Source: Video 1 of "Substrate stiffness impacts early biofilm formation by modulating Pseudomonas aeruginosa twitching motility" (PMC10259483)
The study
The authors place polyacrylamide (PAA) hydrogel pads of different rigidity in a microfluidic flow channel, let the rod-shaped bacterium Pseudomonas aeruginosa (strain PAO1) attach to them, and image the bacteria under controlled flow of minimal medium at 37 °C to study surface colonization.

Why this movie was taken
It compares surface colonization on two gels in the same channel, imaged quasi-simultaneously. Left panel: soft gel (labelled 2.8 kPa in the frames, 2.7 kPa in the caption). Right panel: stiff gel (65 kPa). The caption does not name the strain; it is presumably wild-type PAO1. Imaging is phase contrast, with no fluorescent marker; single attached bacteria appear as dark rods on a grey background. One image per minute for about 6 h; the printed clock (hours:minutes) runs from 00:00 to 05:58. The scale bar, lower right, is printed as "20 m" in the caption, presumably 20 µm. In the paper's general protocol, bacteria attach for 30 min without flow, then unattached cells are flushed out before imaging.

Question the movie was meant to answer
How do bacteria colonize the surface of each gel over time, and does this differ or not between the two rigidities?

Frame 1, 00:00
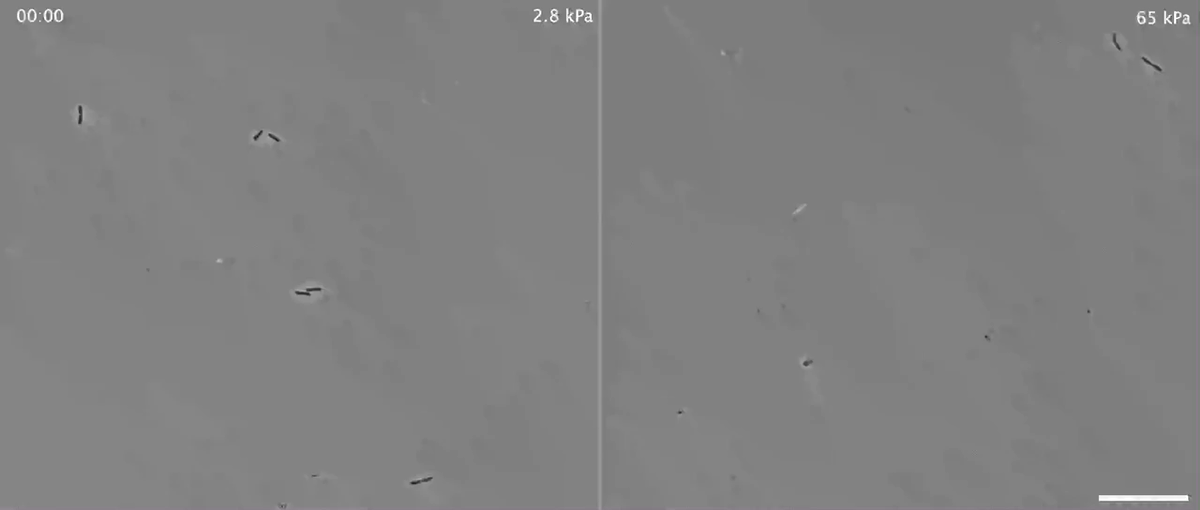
Pseudomonas aeruginosa is starting to colonize two hydrogels from a handful of founder cells, so what follows depends on whether each founder's descendants stay together or spread. This rod carries a single polar flagellum for swimming and retractile type IV pili. In twitching, known from other work, the pili extend, bind a surface and retract, pulling the cell along. How far a retraction moves the cell may depend on how much the substrate yields, and the two gels, sharing one channel and flow, test that. Growth and division, twitching, detachment and arrival of new cells will together set the pattern, and adhesive exopolysaccharide could hold daughters together.

At this moment both surfaces are nearly bare. On the soft gel, about seven rods, each a few micrometres long, lie flat, mostly in close pairs, end to end or slightly overlapping; these are probably recent sisters, though chance neighbours can't be excluded. On the stiff gel, two elongated, kinked rods near one corner may be cells close to division or just-divided pairs. A short dark body there could be a rod standing on one pole, and a bright rod probably lies out of focus, off the surface. With so few founders and no motion yet, the gels can't be compared.

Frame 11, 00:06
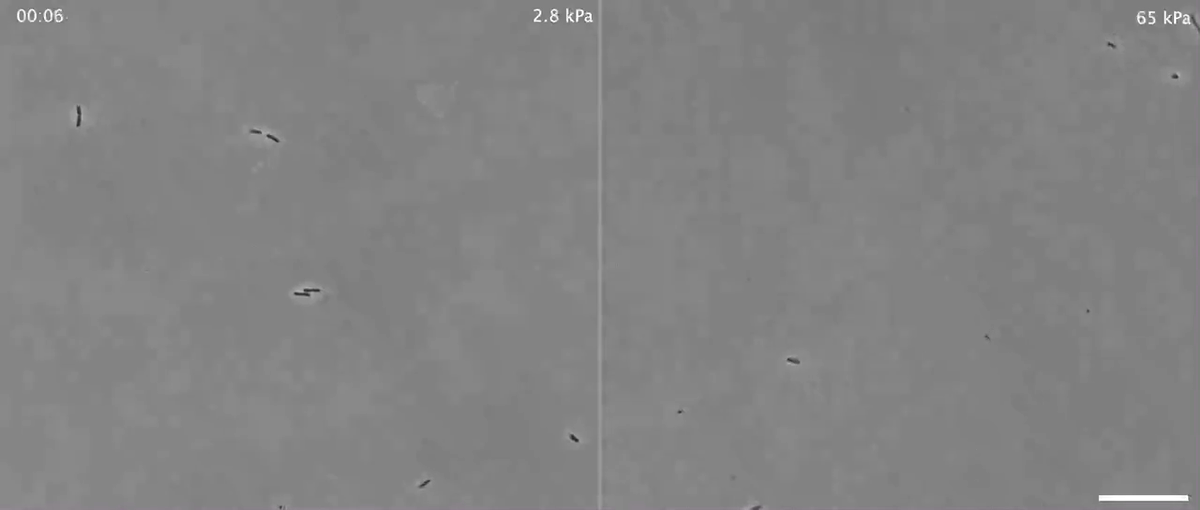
Founder cells on the stiff gel are already separating and crawling, whereas most on the soft gel stay put. On 65 kPa, one elongated rod near the corner resolves into two short cells several micrometres apart by 00:02, supporting the earlier guess of a just-divided pair. Its neighbour then shortens, and by 00:06 only two short, probably tilted, cells remain there; the others left by crawling or detachment. The upright cell shifts about 3 µm over several minutes, then lies flat, suggesting pilus pulling, although flow could contribute. The bright rod was gone by 00:01, consistent with a cell never firmly attached.

On 2.8 kPa, the overlapping pair and the solitary rod barely move. One member of another pair tips up, then lies down at a new angle beside its partner, so attachment by one pole still lets it pivot. The lowest pair loses a member by 00:02, and a new rod appears at 00:06 about 35 µm from the survivor, too far to be its lost sister crawling and so probably landing from the flow. With so few cells, the contrast remains tentative.

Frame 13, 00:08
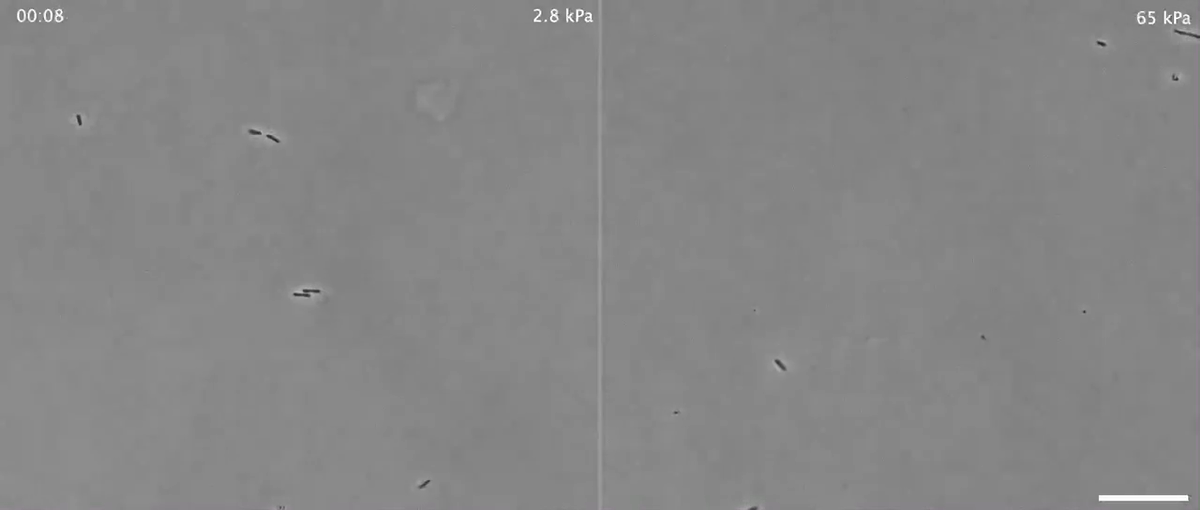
Attachment on the soft gel is still reversible, while cells on the stiff gel keep moving in short steps. On 2.8 kPa, the rod I called solitary was probably two sisters end to end: it is bent at its middle through 00:07, and by 00:08 only one half-length cell remains in nearly the same place. The other has vanished without a neighbour appearing nearby, so it most likely detached and was carried off; tilting out of view is less likely. The rod that landed by 00:06 is gone by 00:07, a visit of a minute or so. The remaining pairs hold their positions.

On 65 kPa, specks on the gel shift together by slight drift, but two cells move beyond it. The formerly upright cell advances roughly 2 µm and turns by 00:07, then pauses. This step and stop suits intermittent pilus retraction, though flow may help. A long rod, perhaps an undivided pair, also enters at the corner.

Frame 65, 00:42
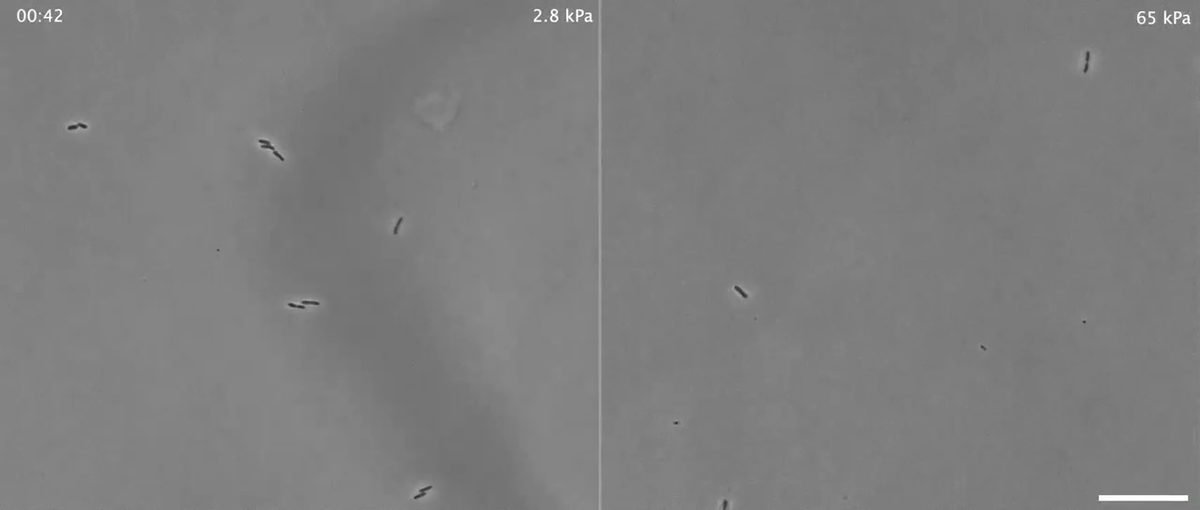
Growth has begun to add cells on both gels, and on the soft gel newborn cells either stay touching their kin or detach, while the stiff gel keeps exchanging cells. On 2.8 kPa, the lone half-length cell tips, lies flat and elongates, then is two rods end to end by 00:42. The lowest rod also becomes two, and the upper pair becomes three by 00:25. The overlapping pair gains nothing: one of its rods is abruptly half as long at 00:19, the other divides by 00:26, and at 00:27 only two cells remain, so two newborns probably came off. Retained daughters slide and pivot yet stay in contact; short pilus pulls, growth and adhesion could all contribute. A new rod has landed by 00:36.

On 65 kPa, the central cell travels about 20 µm over 34 min relative to the gel's specks, roughly along its long axis. That persistence suggests polar pilus pulling, though flow isn't excluded. It lengthens until 00:25 and is short by 00:28, probably having divided, with the sister's fate unclear. The upper cell mostly turns and elongates, apparently constricting by 00:42, so not every cell there travels. Others come and go.

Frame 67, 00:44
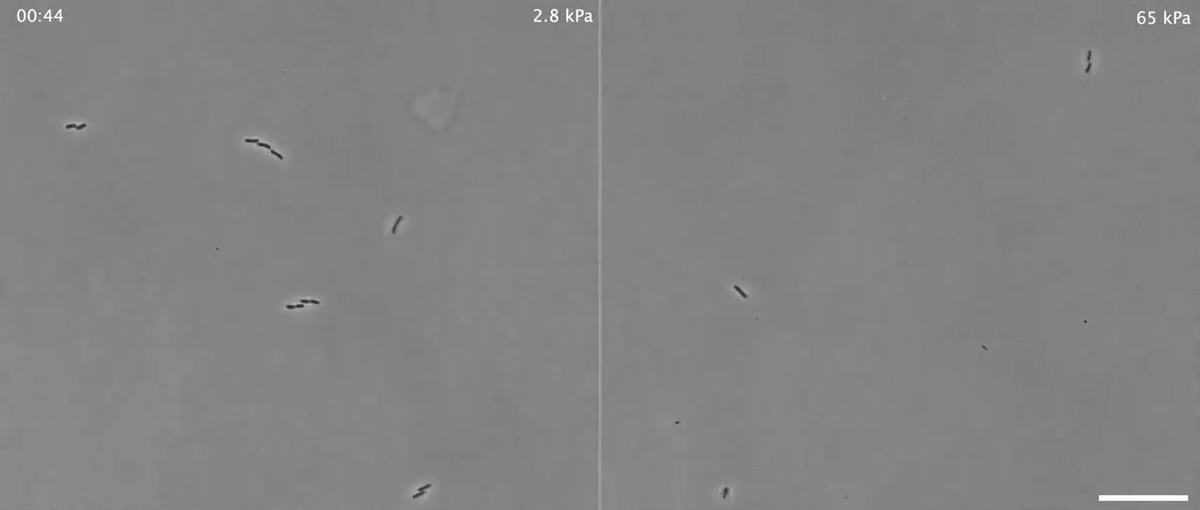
Cells on the soft gel are swinging back and forth within their families rather than moving away. In the upper trio, the end cell lay beside the middle one at 00:42, and within a minute it moves outward by about 2.5 µm, back to the place at the end of the chain that it held at 00:40 before tipping up at 00:41. By 00:44 the three again form a chain. Growth adds only about a tenth of a micrometre per minute, so it cannot explain this step. Because the move is reversible, the cell is probably held by one pole or by its sister and swung by pilus retraction or by flow. Stronger adhesion at one pole was measured for P. aeruginosa in confined microcolonies (PMC5856753). The leftmost pair flips its bend while touching, so the sisters pivot at their junction. The solitary rod that landed earlier remains attached.

On 65 kPa, the upper cell's constriction has become a clear break with the halves offset, so division is probably complete, though the daughters have not dispersed. The central cell swivels and returns without travelling, a pause in its run. The lowest cell moves a few micrometres into view, and two short bodies appear only at 00:43, perhaps brief visitors.

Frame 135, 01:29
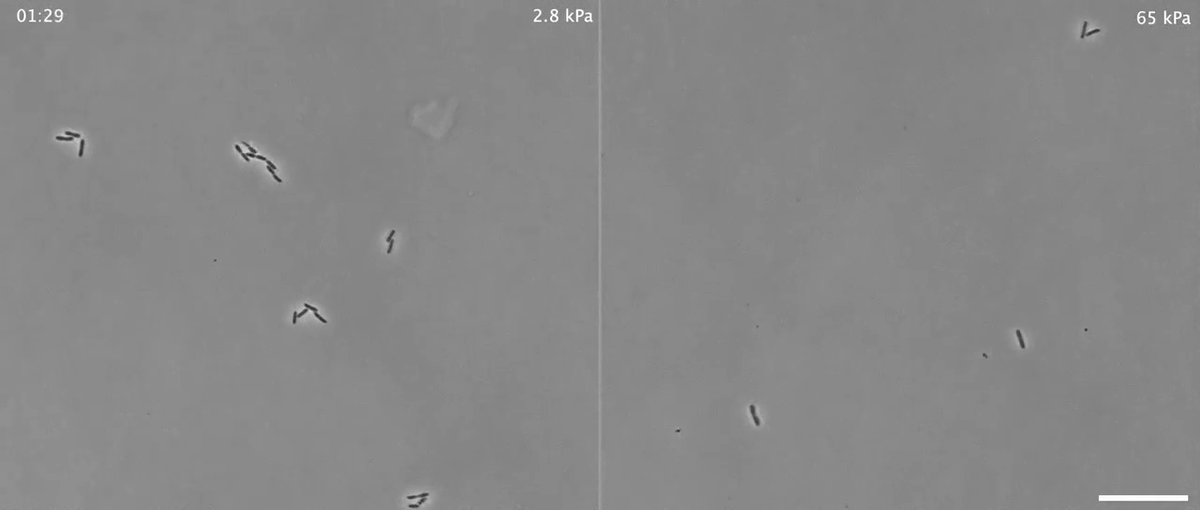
Growth is now enlarging families on the soft gel, while the stiff gel exports or loses much of what its cells produce. On 2.8 kPa, the upper trio becomes about six cells, touching or nearly so. Retention remains incomplete: the overlapping group again divides to four short cells by 00:44 and is down to two by 00:49, and the solitary rod is about half as long by 00:55, so sisters probably detached just after division. The survivors regrow to about four and two cells by 01:29, consistent with doubling in roughly 30-40 min. Daughters still pivot into V and L shapes, so adhesion holds them without locking their orientation.

On 65 kPa, the upper pair has lost a daughter by 00:45, and the survivor regrows and divides. What is probably the central cell tilts upright, travels about 30 µm and leaves view around 01:22; the lower cell moves nearly 20 µm, mostly by 00:59. Their different headings favour pilus-driven crawling over passive drag. A newcomer appearing by 01:06 stays and elongates.

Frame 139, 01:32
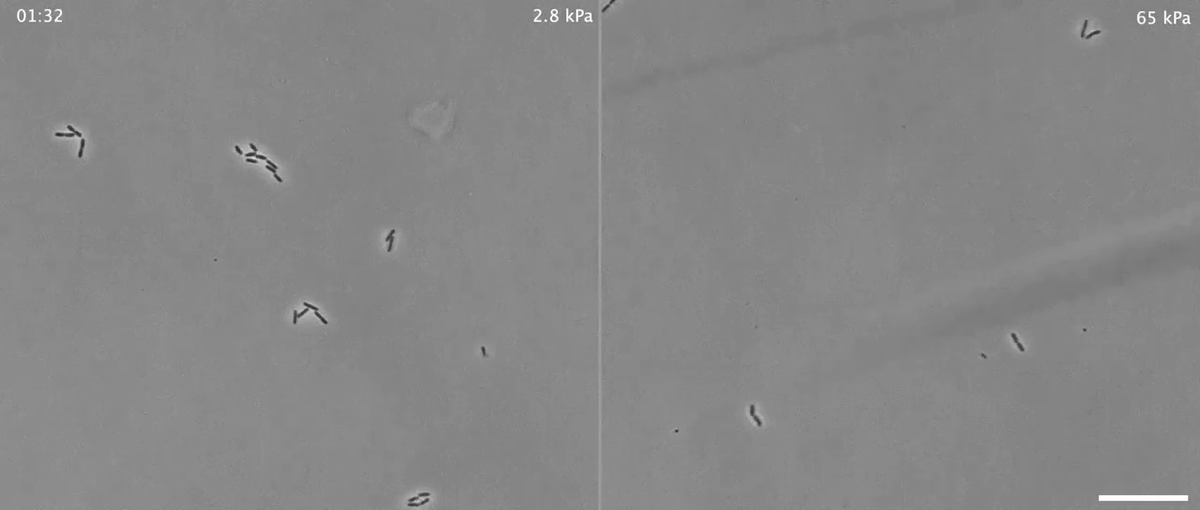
Division is now advancing on both gels, so the contrast still lies in where daughters go rather than whether cells grow. On 65 kPa, one of the lower rods turns by roughly ten to fifteen degrees and shows a distinct notch at mid-length by 01:32, consistent with late septation. The other bends sharply at its middle, as if two nearly separated daughters were hinging there. The upper pair pivots without dispersing, and a rod or pair progressively enters at the far corner from 01:30, most likely by crawling.

On 2.8 kPa, the largest family loosens from a tight chain into about eight short cells. One member appears curved at 01:30, and separate short rods occupy that area by 01:31, suggesting that a dividing cell snapped or swung apart. Small gaps open, but the family stays clustered, so retention does not require continuous contact. A cell in the leftmost trio also pivots, and a short rod newly appears at 01:32, probably landing from the flow; whether it stays is unknown.

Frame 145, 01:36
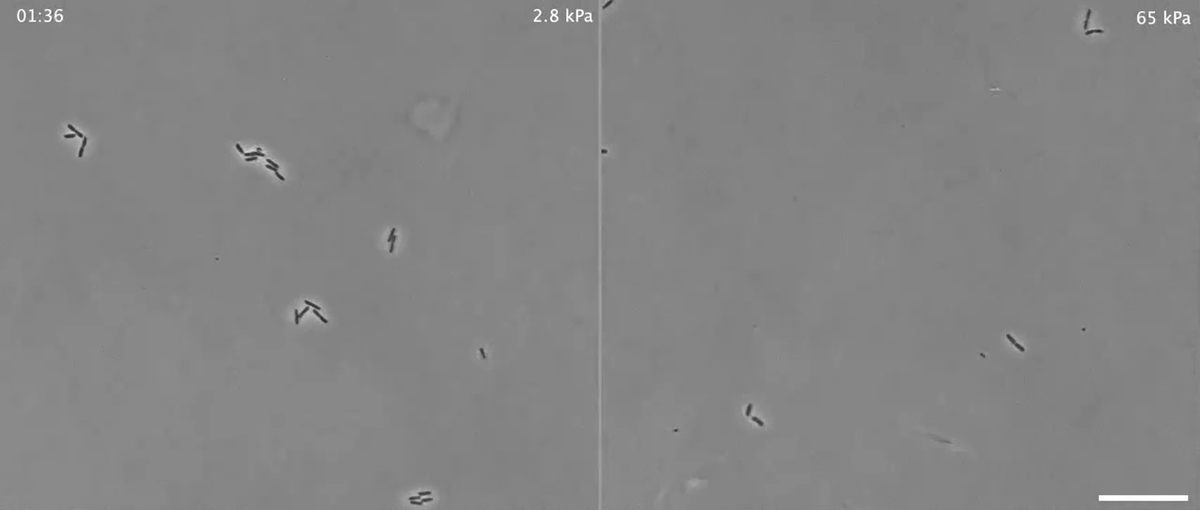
Daughter cells on the stiff gel are coming apart, while the soft-gel families keep rearranging without breaking up. On 65 kPa, the rod bent at its middle resolves into two short cells with a gap of about a micrometre by 01:36. This supports the earlier hinge reading, although they have not yet dispersed. The notched rod swings by roughly another fifteen degrees but stays joined, so its septation is slower or its poles still adhere. The upper pair opens from a V to an L and shifts 1-2 µm, more than the gel's specks do, probably by pilus pulling.

On 2.8 kPa, the lowest family loosens into about four distinct cells. One cell of the leftmost trio, still until 01:35, draws inward and looks shorter within a minute, probably by tilting. The short newcomer of 01:32 pivots but stays, whereas a longer rod seen nearby at 01:33 is gone a minute later. Brief streaks over the stiff gel are probably cells carried past in the flow, a possible source of recruits.

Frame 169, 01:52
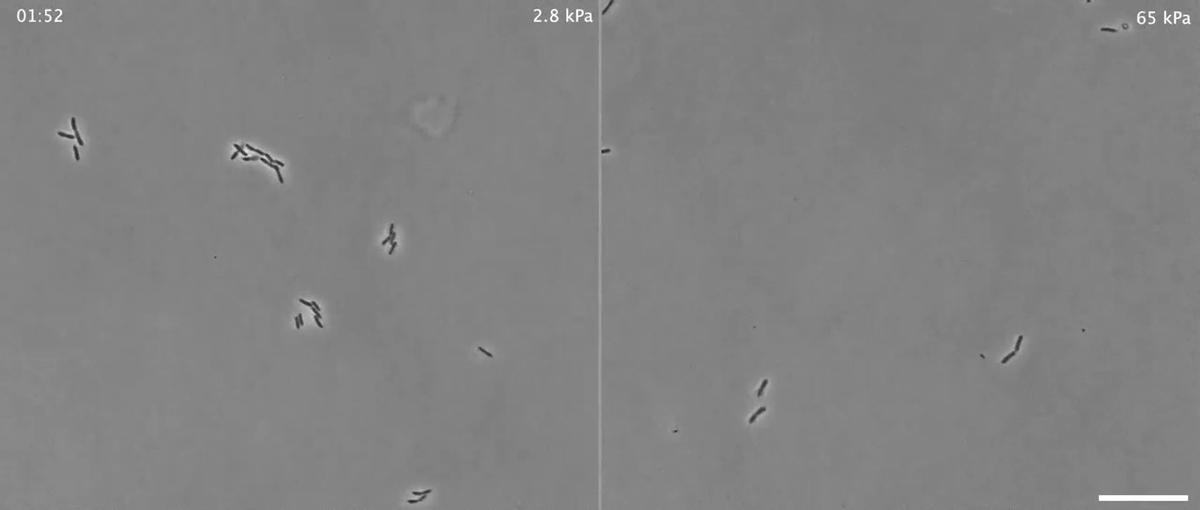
Daughter cells on the stiff gel now separate soon after division, and some move beyond contact. On 65 kPa, one cell of the upper pair divides by 01:41. One daughter is several micrometres away by 01:46, standing on one pole; its sister later shifts toward it, while the other original cell moves nearly out of view. These different directions favour pilus pulling over passive drag, although flow could move a weakly held cell. The notched rod hinges at its middle by 01:41, supporting late septation, but its daughters remain together. The lower sisters roughly double their spacing to about 6 µm. A rod near them at 01:49 is gone by 01:52.

On 2.8 kPa, the solitary rod's descendants become about four touching cells. Newborns still come off other families: the leftmost trio reaches four by 01:41 and is three by 01:49, and the lowest family falls from four to three by 01:40 and to two by 01:47. Both remaining cells there then lengthen and constrict by 01:52, so detachment and division run side by side. The lone newcomer lies flat and stays, answering the earlier question about its retention.

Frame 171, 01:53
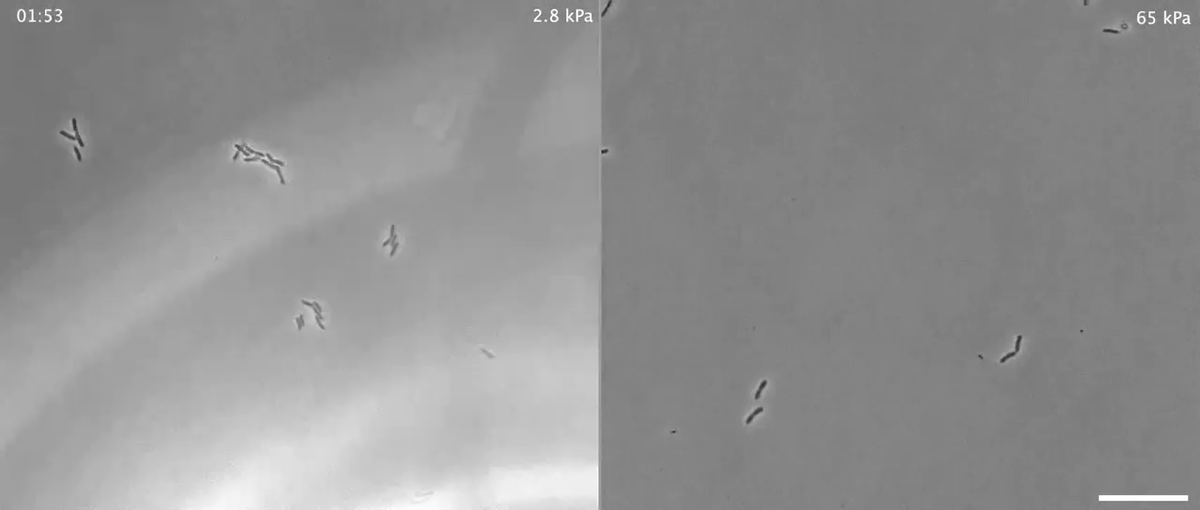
Little changes biologically in this minute, and the families on the soft gel hold their places. On 2.8 kPa, the broad bright bands probably come from something out of focus in the light path, perhaps an air bubble in the channel. They wash out phase contrast, so the paler lone newcomer and the nearly invisible lowest pair should not be read as lysing or detaching. The other families keep their arrangement apart from a slight shared drift, and one cell of the leftmost group pivots a little. If a bubble is passing, it has not visibly stripped these cells so far; an air-liquid interface touching the gel could do so, which makes the next frames worth checking.

On 65 kPa, the sisters from the notched rod fold into a sharper V while still touching, so they continue to hinge at their shared poles. The lower pair moves only with the gel's specks, a pause in its separation.

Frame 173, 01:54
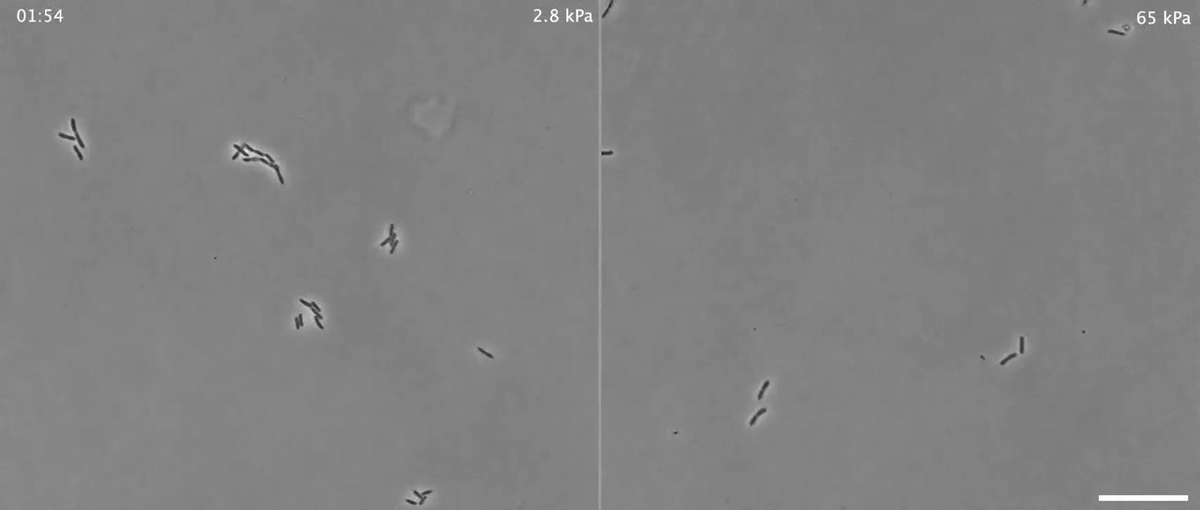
The families on the soft gel came through the disturbance attached, and the lowest one completes division. On 2.8 kPa, normal contrast has returned and every group, including the lone newcomer, is where it was apart from a slight shared drift. Whatever crossed the light path therefore stripped no visible cells, and their paleness was optical rather than lysis. The two long, constricted rods of the lowest family have become four short cells set at angles to one another, so both finished septation within about two minutes and the new sisters swung at their joints. That family is now back to the number it had before its losses around 01:40-01:47. One cell of the leftmost group pivots slightly while staying beside its kin.

On 65 kPa, the sisters from the notched rod now look separate. One swings by roughly ten degrees and a gap of about a micrometre opens at their former hinge, so their last polar contact has probably given way; a pilus pull could do this, with flow as an alternative. A rod at the edge also advances slightly further into view than drift explains, consistent with slow crawling, while the lower pair keeps its spacing.

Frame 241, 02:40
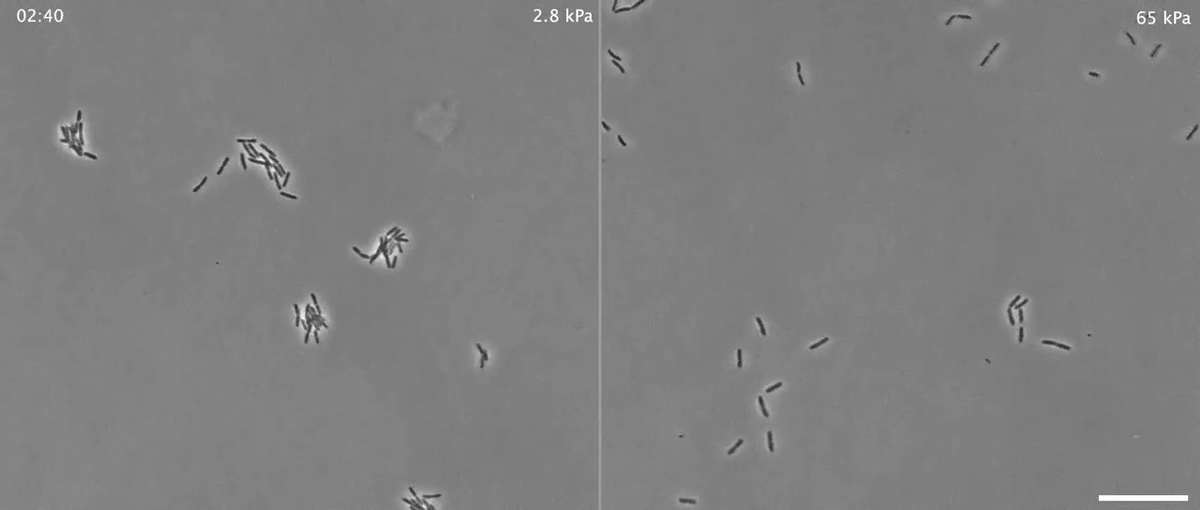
Growth now dominates both gels, building compact microcolonies on the soft one and a sparse, widening population on the stiff one. On 2.8 kPa, each founder family roughly doubles, to about 55 cells in all. Kin pack side by side and partly overlap, so some probably tilt or climb over each other. The lone newcomer becomes about three touching cells. Retention still leaks: one cell leaves the upper family by 02:10 and divides by 02:24, and its daughters move 5-10 µm away, so crawling is possible on this gel.

On 65 kPa, the separated lower pair divides into four by 02:00, all in a line, and the sisters then draw apart. A newcomer that landed about 10 µm away at 01:59 joins them and divides by 02:30. By 02:40 this mixed group is about seven mostly non-touching cells over some 25 µm, dispersing in several directions, as pilus-driven twitching would produce. The former notched-rod pair grows to about six or seven, most still close together, so dispersal isn't uniform. Visible cells rise roughly three- to fourfold. Dividing about every half hour would give nearly threefold in these 46 min, so growth supplies most of the gain, with landing and entry from the edges adding the rest. The field no longer mainly loses cells.

